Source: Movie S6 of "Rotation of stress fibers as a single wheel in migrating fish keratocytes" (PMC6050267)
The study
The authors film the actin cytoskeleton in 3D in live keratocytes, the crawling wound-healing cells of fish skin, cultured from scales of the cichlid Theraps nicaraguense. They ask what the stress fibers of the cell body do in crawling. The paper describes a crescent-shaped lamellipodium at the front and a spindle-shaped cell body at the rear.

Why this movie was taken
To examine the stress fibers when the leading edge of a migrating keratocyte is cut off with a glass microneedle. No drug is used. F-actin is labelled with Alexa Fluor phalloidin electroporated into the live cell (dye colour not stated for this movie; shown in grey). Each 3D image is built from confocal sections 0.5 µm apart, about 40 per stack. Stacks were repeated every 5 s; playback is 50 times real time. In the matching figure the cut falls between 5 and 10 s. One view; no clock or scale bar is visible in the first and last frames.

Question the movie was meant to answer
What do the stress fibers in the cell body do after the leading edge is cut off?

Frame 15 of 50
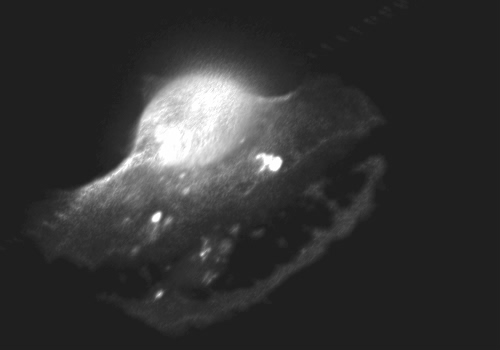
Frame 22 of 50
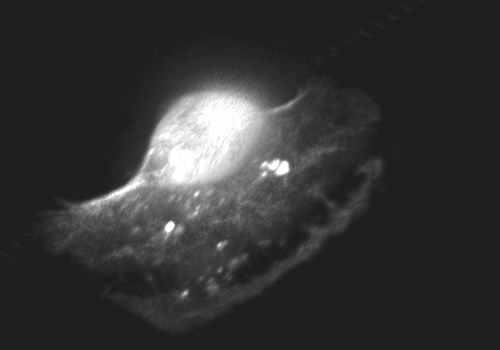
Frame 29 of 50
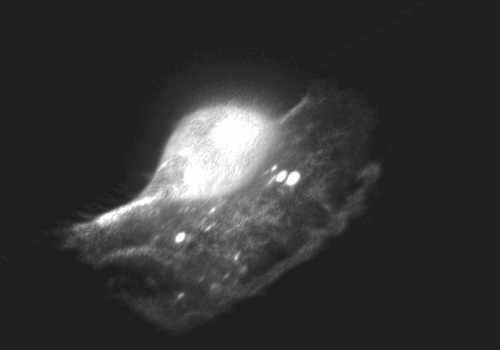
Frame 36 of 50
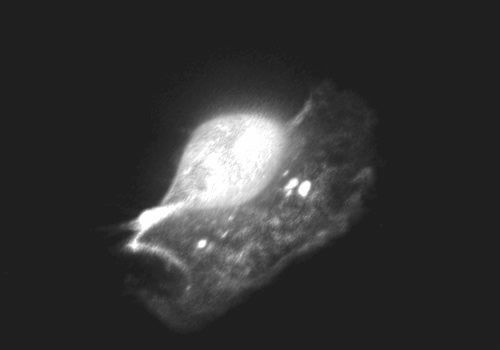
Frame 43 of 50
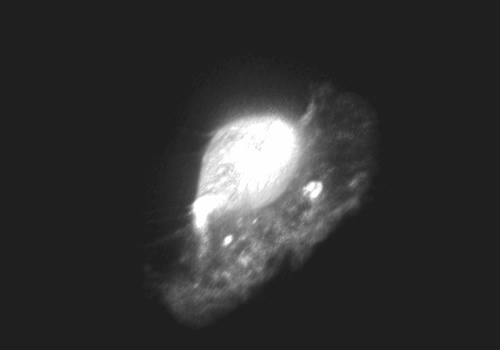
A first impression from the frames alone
Streak sweep persists after the cut, and its ratio to body speed varies instead of staying fixed. Seen: streaks keep moving from rear toward front after the cut. The notes put them at about 1.3 times body speed before and just after the cut, about 1.4-1.6 later, and about 1.3 at the end. Established: the top of a body rolling without slip moves at twice the speed of its centre, and stress fibers are reported to rotate in keratocytes. Inference: a ratio below 2 fits rolling with slip, or streaks lying on the sloping side of the body. If the later rise is real, rotation is not simply geared to translation: the fibers may turn at their own rate while the anchored body slows. Actin dragged in from the collapsing flank, or forward flow over the top, could give the same rise.

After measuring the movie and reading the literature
Top actin sweep outlasts cutting the cell front
In one crawling fish-skin cell, actin streaks on top of the cell body kept moving forward faster than the body after the cell's front was cut off, and their lead relative to body speed rose for about 80 seconds as the body slowed, though a fixed gearing between the two is not ruled out.

A fish keratocyte crawls with a flat front and a rounded rear body wrapped in stress fibers, which the source paper says turn like a wheel. The first reader saw streaks on the body sweep forward faster than the body, by a factor that changed after the front was cut off.

What is missing comes first. The underside of the cut cell cannot be seen, only one cut cell is available, and the original stacks are not. The one test that could separate steady rotation from fixed gearing came out split.

The sweep itself is real. Streaks lead the body in 12 of 12 blocks, and a body-locked pattern is clearly worse in 9 of 10 windows. Kymographs show streaks crossing from rear to front between the body margins. The lead does change: in the central band the ratio is 1.37 before the cut, then 1.50, then 1.63 by frames 17-24. Uncorrected drift could account for part of this. The later fall is not secure, because the body saturates and the path turns toward the direction in which depth seems to be projected.

The ratio rises while the body slows, from about 5.0 to about 2.8 px per frame; part of that slowing precedes the visible cut. In the central band the speed of streaks relative to the body stays between 1.5 and 1.9 over frames 1-25, and a constant value fits better than a fixed ratio (chi2 0.8 against 7.1, 5 dof). Against this, other estimators make it less steady, and a fixed ratio fits better for the post-cut blocks alone, for the second half and for the whole movie. So the reader's idea that rotation is not simply geared to translation is possible, not shown.

Most of this is expected. Fig. 2E puts rotational speed at half of crawling speed, predicting a ratio near 1.5, and Fig. 3E shows a rotational offset that does not change with cell speed. In the uncut cell of Movie S3, fibers on top move at about 1.5 to 1.8 times body speed above a slower underside. The paper says only that rotation continued after the cut, and its figure stops at 30 s. The 2025 review repeats the one-half rule without cutting data in the passages read.

What remains is a time course from one cell. Measuring angular speed of top and bottom fibers in the stacks of the 11 cut cells would decide between steady rotation, fixed gearing and surface flow.

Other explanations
1. Fixed gearing, ratio about 1.44 throughout. For: acceptable for the whole movie (9.8 for 11 dof), better than a constant excess in the post-cut blocks and f25-49, and not rejected even in f1-25 (7.1 for 5 dof). Against: central-band intervals for f1-8 and f17-24 do not overlap. About 45%.

2. Stage or stack drift. For: the severed strip creeps rearward about 0.7 px/frame; an added 0.6 would cut 1.63 to 1.53 and bring it near the f1-8 interval. Against: the strip's parts move differently, so it may be shrinking; drift cancels in the excess. It may explain part of the rise.

3. Forward cortical flow over the top without rotation. For: the underside is not visible, and the paper's rotation test after the cut uses the same upper surface. Against: in uncut S3, top fibers pass down the front while the underside lags. About 10%, not excluded.

4. Actin dragged in by the collapsing flank. Against: the rise is complete by f17-24, before the flank collapses (about f34-40), and the excess is not higher afterwards. About 5% for the early rise.

5. Viewing tilt, position and saturation. For: grain and stray dashes along about 150 deg suggest depth projects that way, across the early path (63 deg) but near the late path (5 deg). The ratio also varies sideways across the body (f1-8 1.52 to 1.12; f9-24 1.61 to 1.37), from in-plane turning or tilt, so one number per block is a simplification. It makes the late fall unreliable.

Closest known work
Nearest: PMC6050267 (the source, opened). Same: rotation with slip, r*omega about half of migration speed, a constant rotational offset across uncut cells, rotation continuing after the cut. Left as new: the measured ratio and excess over time in one cut cell, n=1.

PMC12582641 (2025 review of the same work, opened). Same: the one-half rule; stress fibers rotate faster than nucleus and membrane; contraction drives rotation, probably for steering. Differs: in the passages read, no cutting experiment and no before/after ratio.

Anderson et al. and Svitkina et al. (rolling of keratocyte bodies) are known here only through citation in the source; searches did not return them, so absence from older print is not established. PMC10449835 (keratocyte slow and fast modes) was a search hit, not opened.

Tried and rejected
Body-locked texture: rejected in 9 of 10 windows. Method bias: synthetic shifts recovered approximately, poorly at low speed. Mask choice: 15 masks, spread 0.1-0.4 px/frame. Severed strip as fixed reference: ambiguous. A single law for the whole movie: fixed ratio fits better than constant excess, but the halves disagree. Block f5-8 at lag 1 is erratic (interquartile range 2.26-6.78). S7 as negative control: failed. S2 was not measured. The first script failed on a missing module and was rerun.

